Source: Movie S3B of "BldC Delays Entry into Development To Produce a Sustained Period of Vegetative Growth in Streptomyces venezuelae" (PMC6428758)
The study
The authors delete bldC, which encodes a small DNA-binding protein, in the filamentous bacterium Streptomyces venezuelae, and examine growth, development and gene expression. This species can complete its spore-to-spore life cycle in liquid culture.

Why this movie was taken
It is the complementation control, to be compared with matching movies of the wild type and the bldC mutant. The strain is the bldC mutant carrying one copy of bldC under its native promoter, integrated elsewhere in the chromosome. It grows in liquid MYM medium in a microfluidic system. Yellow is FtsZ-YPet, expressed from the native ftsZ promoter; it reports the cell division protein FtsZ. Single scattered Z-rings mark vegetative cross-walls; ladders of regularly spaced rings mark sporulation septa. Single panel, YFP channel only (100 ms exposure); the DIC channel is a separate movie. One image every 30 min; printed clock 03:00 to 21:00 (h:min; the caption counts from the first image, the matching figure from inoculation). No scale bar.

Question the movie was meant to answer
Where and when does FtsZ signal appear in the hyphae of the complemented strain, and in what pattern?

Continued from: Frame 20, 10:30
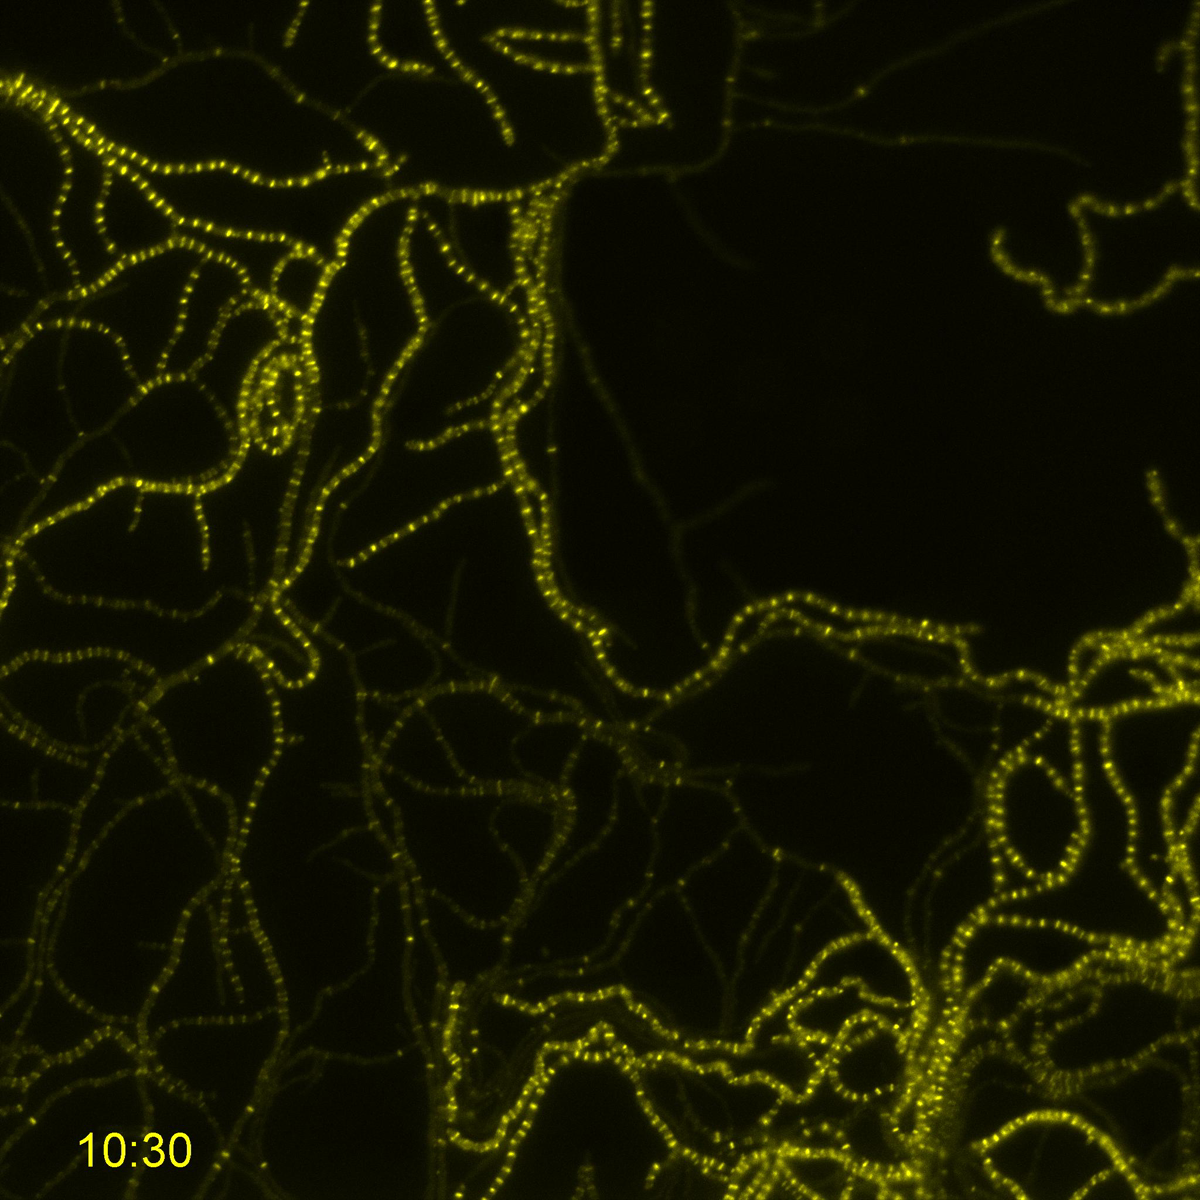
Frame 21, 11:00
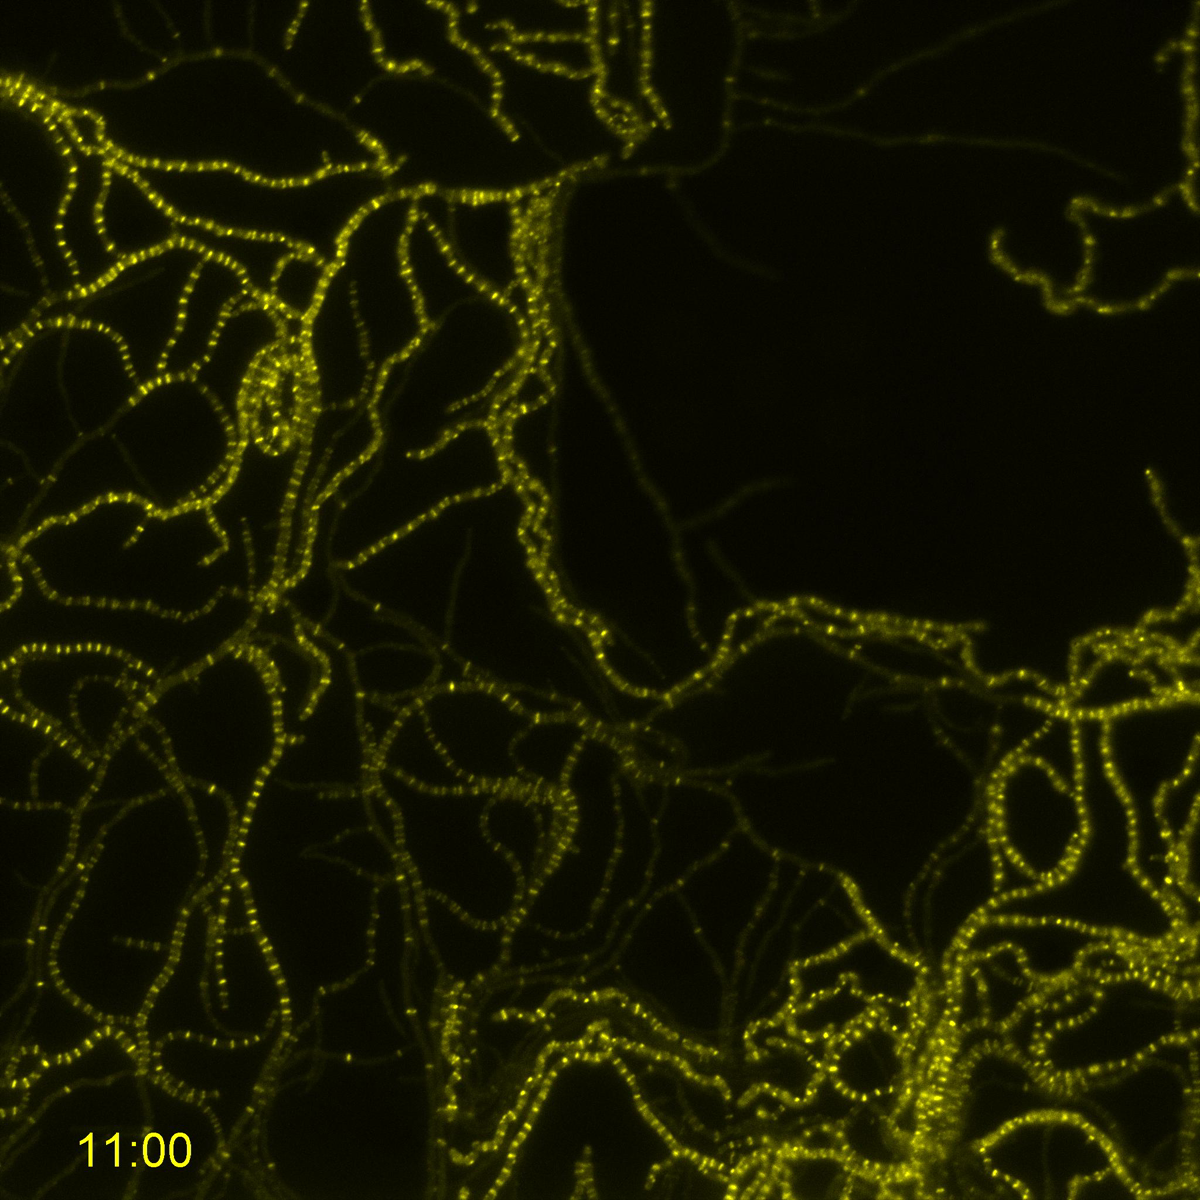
Sporulation septation is catching up in the later hyphae while the first-committed ones come apart into rods. FtsZ-YPet sharpens from faint bands into bright, evenly spaced rings in the arched hyphae below the coil, and thin side branches nearby gain ladders. Septation thus includes slender, recently formed branches, though one dim stretch joined to a laddered hypha still lacks regular rings, so the border there persists.

Waviness now spreads to many laddered hyphae: straight upper branches buckle, a short side branch kinks near its tip, and a hooked hypha swings to a new position. In the matching DIC movie the earliest chains are rods hinged at their joints, and a few others begin to show angled segments, so the bending probably marks sister compartments snapping apart at closed septa. Flow may also have moved the hooked hypha.

Thin, ladder-free branches beside the empty area still extend, and a new one appears, so vegetative growth continues. Dots remain in the earliest chains, many of them inside rods, so septation there is part finished: some septa have opened while others still hold FtsZ.

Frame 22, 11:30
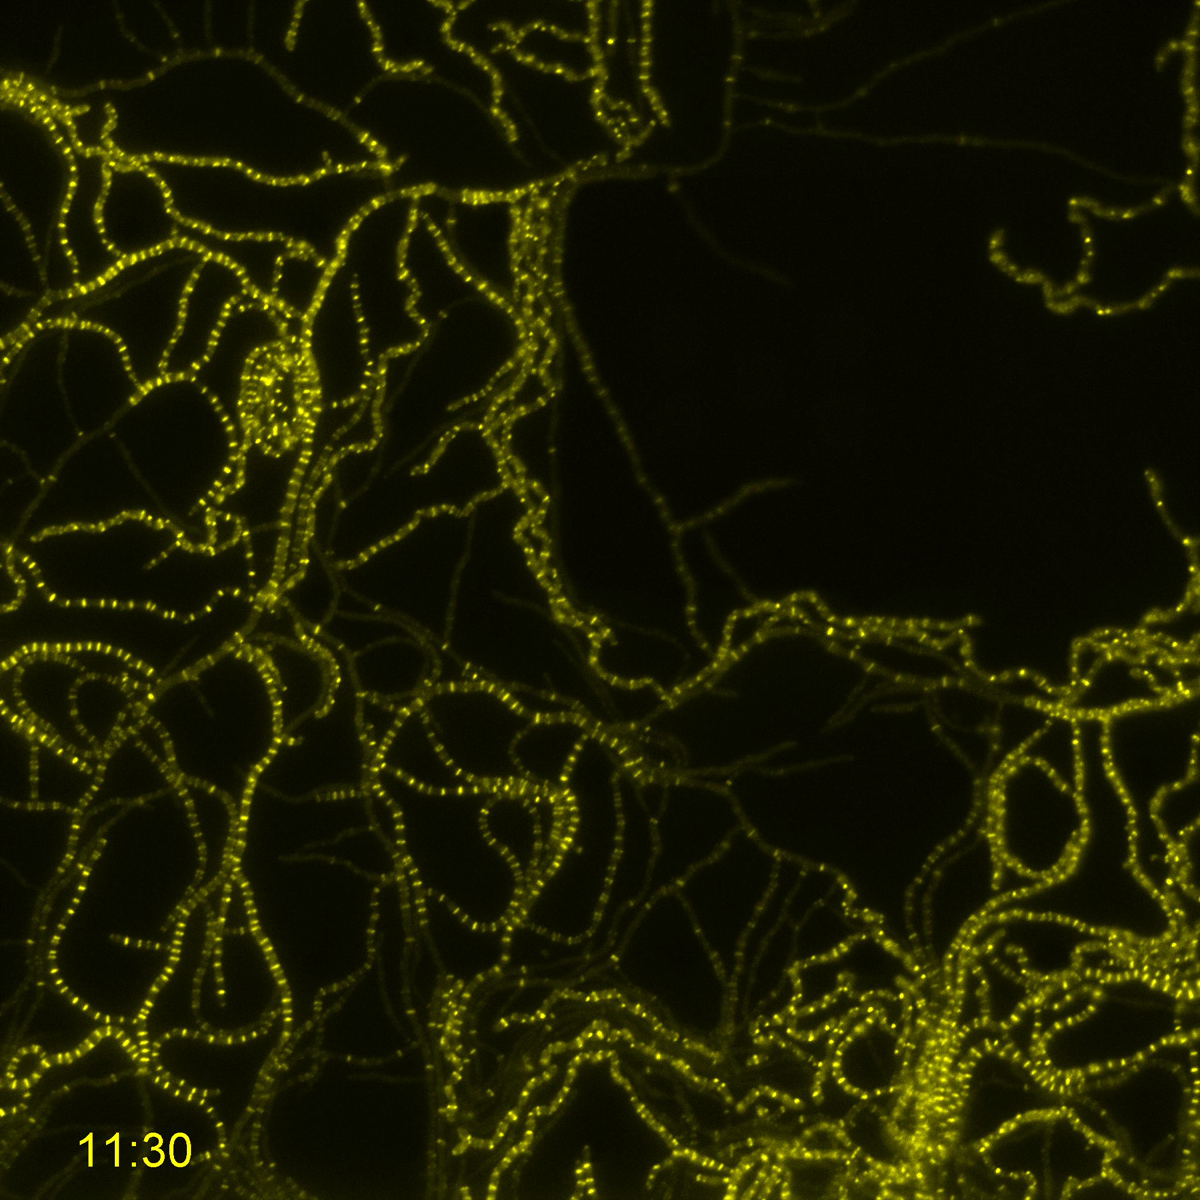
The later-committing hyphae are now consolidating their Z-rings, while the ones ahead of them begin to separate into compartments. In the arched and looped hyphae below the coil, FtsZ-YPet gathers into brighter, narrower bands with darker gaps between them. Spacing stays about the same, so FtsZ is probably being drawn from the cytoplasm and weaker polymers into sites already chosen, alongside new synthesis as the total signal still rises; sharper focus may add to this.

Ladders beside the coil become more dot-like, consistent with constriction, and more hyphae zigzag. One laddered hypha next to the coil buckles where it curves, and its far end, which met a junction at 11:00, now lies free of it. Another hypha near the upper bundle also shows a newly free end. In the matching DIC movie such zigzags are short rods bent at their joints, so the free ends probably arise where closed septa snap open; tension passed along the chain from neighbouring snaps could help, as proposed for this species (PMC4999543).

Thin, ladder-free branches still extend into open space. The earliest chains keep many dots, so FtsZ has not been cleared from them as a whole.

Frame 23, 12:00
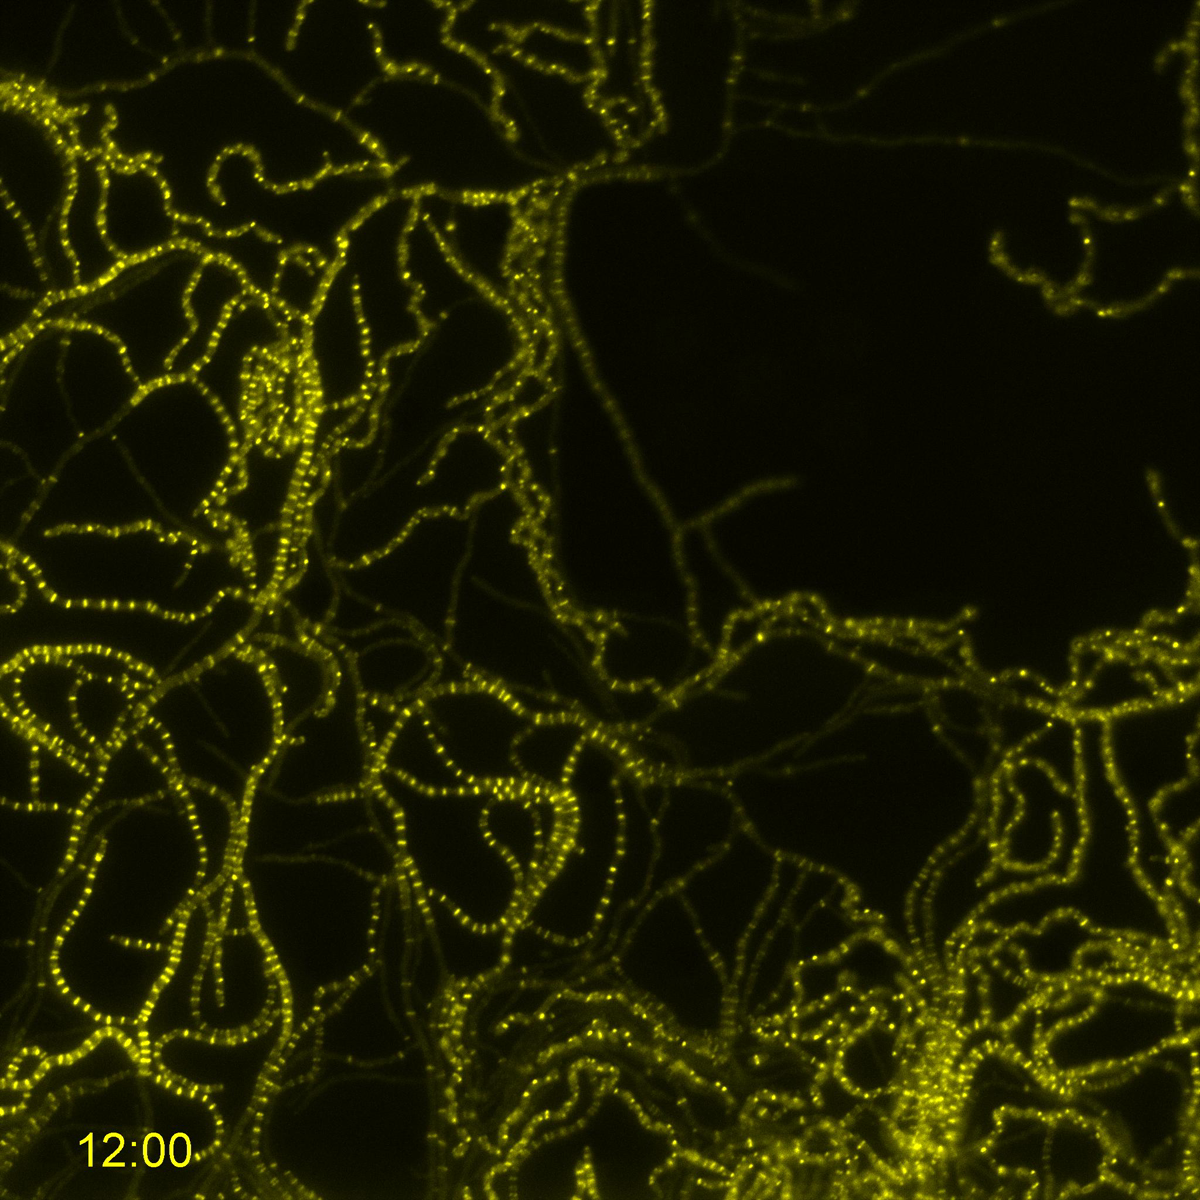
Laddered hyphae are now breaking apart, while septation behind them continues. In the upper mycelium, a laddered hypha that joined two junctions at 11:30 has parted into a short stub and a long piece whose free end curls into a hook; a neighbour also parts. The closed loop near the dense mycelium opens, with free ends curling inward. The pieces keep rings almost to their ends and together roughly match the former length, so this is separation and not lysis. In the matching DIC movie the hooked hypha was smooth at 11:30 and is now a curved row of short rods, so many sporulation septa opened within the same half hour and the break probably fell at one of them. Such bursts fit the hinged snapping known in this species, where one separation can strain the next septum (PMC4999543). Each hinge that opens on the same side would curl the chain.

Below the coil, FtsZ-YPet ladders stay sharp at unchanged spacing. The branch bordering the empty area brightens without a clear ladder, perhaps before committing, although it held uneven foci at 11:30 and softer focus may hide them. Other thin branches still extend, and no ladder has lost its rings along its whole length.

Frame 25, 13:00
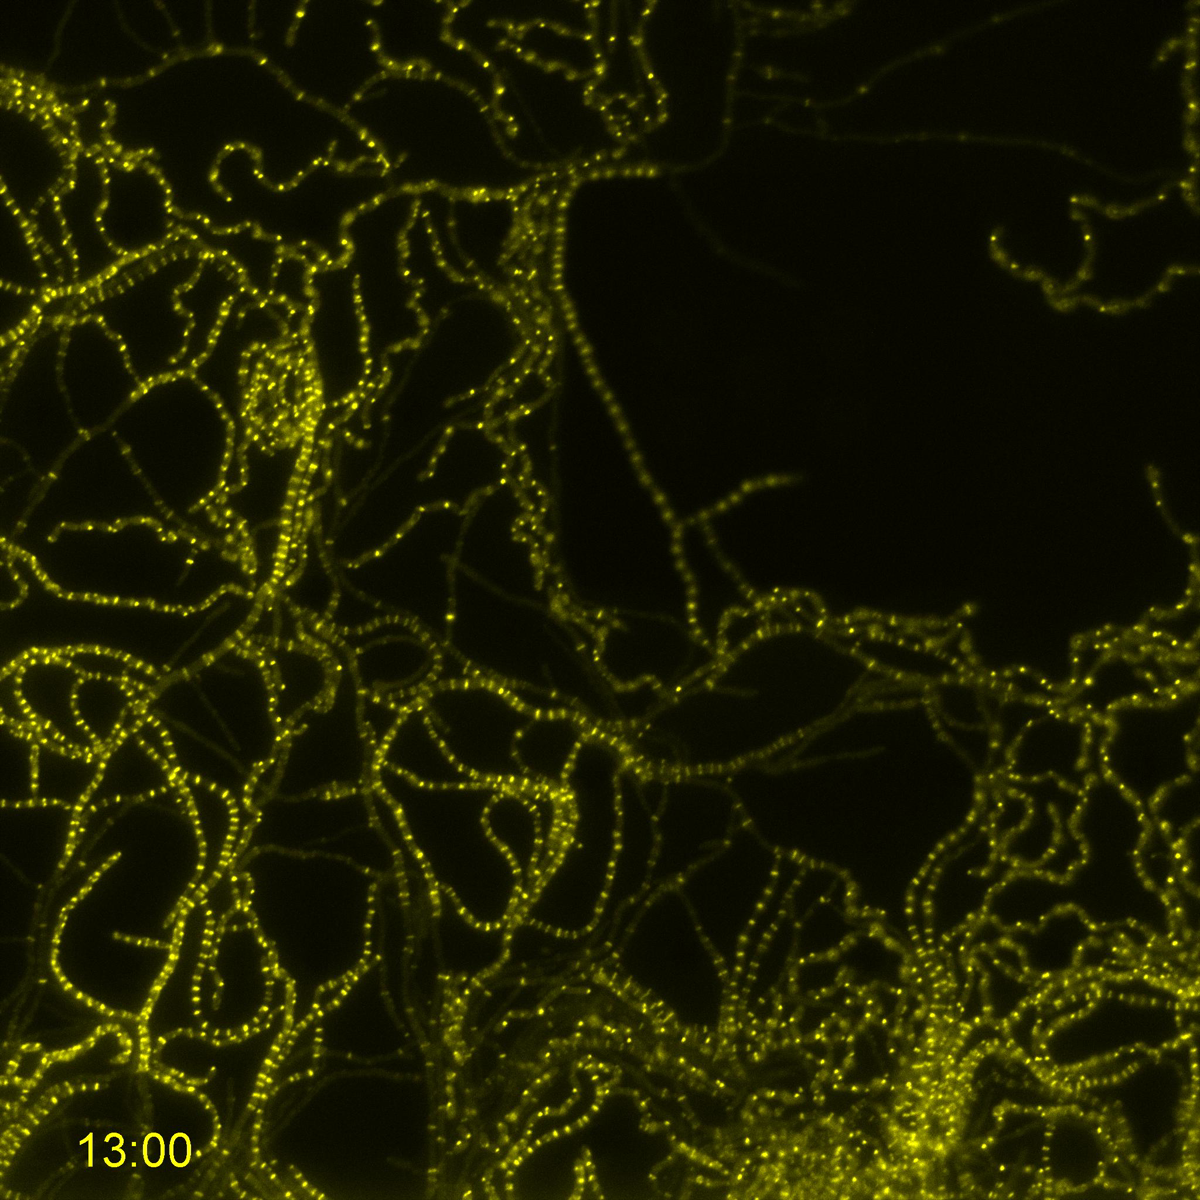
Sporulation septation now takes in branches that were still plain at 12:00, while chains formed earlier divide into compartments. The branch bordering the empty area had brightened; by 13:00 it and its side branch carry evenly spaced FtsZ-YPet foci, and the side branch's tip has hardly advanced, so growth stops as the hypha commits. Regular foci also appear in a thin branch left of the coil and along the hypha crossing below the empty area. A few faint, ladder-free branches remain, some still lengthening slightly. Total FtsZ signal in the field peaks at about 12:30, as new ladders stop outnumbering those past their peak.

Below the coil, a smooth laddered hypha turns wavy by 12:30, then its broad bands shrink to dimmer dots by 13:00. Straight laddered hyphae near the far side buckle in the same order. In the matching DIC movie the wavy chains are rods hinged at their joints, with dots often inside rods, so bending marks septa that have closed and opened while others in the same chain still hold FtsZ. Most chains keep many dots, so FtsZ has not been generally cleared; the rods are newly divided compartments and need not yet be mature spores.

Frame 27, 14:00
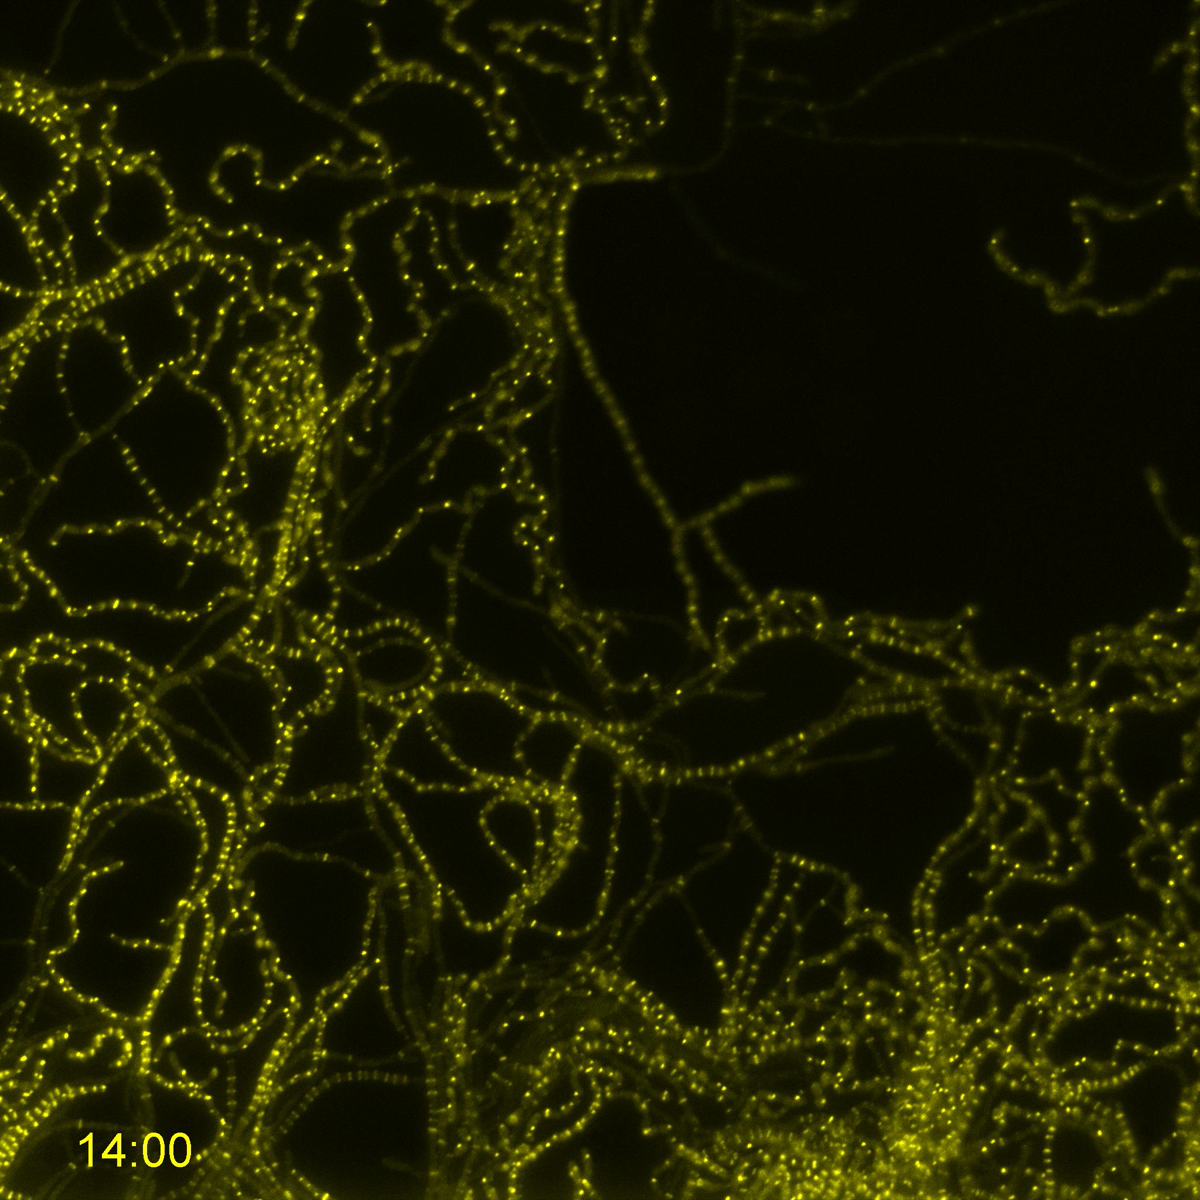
Constriction now spreads into the later-committing hyphae beside and below the coil, so much of the mycelium is probably closing its sporulation septa together. FtsZ-YPet bands that spanned these hyphae at 13:00 shrink to compact dots by 14:00, while keeping their regular order. Total signal has fallen by roughly a sixth from its 12:30 peak, which could mean FtsZ is being lost or no longer replaced, though bleaching or focus could contribute.

Bending accompanies the shrinkage. A smooth, hooked hypha with a free end starts to kink by 13:30 and zigzags by 14:00; the neighbouring closed loops stay mostly smooth until 13:30, then crumple. Since the hooked hypha has a free end, compression between two anchored ends is a less likely cause. In the matching DIC movie it passes from a smooth filament to rods angled at their joints over the same hour, so hinged snapping of closed septa, known in this species (PMC4999543), fits best.

Septation still recruits stragglers: a faint hypha arching near the lower edge gains a clear ladder. The branch bordering the empty area keeps broad foci and a stationary tip, so it lags. Whole-chain ring clearance is still not evident.

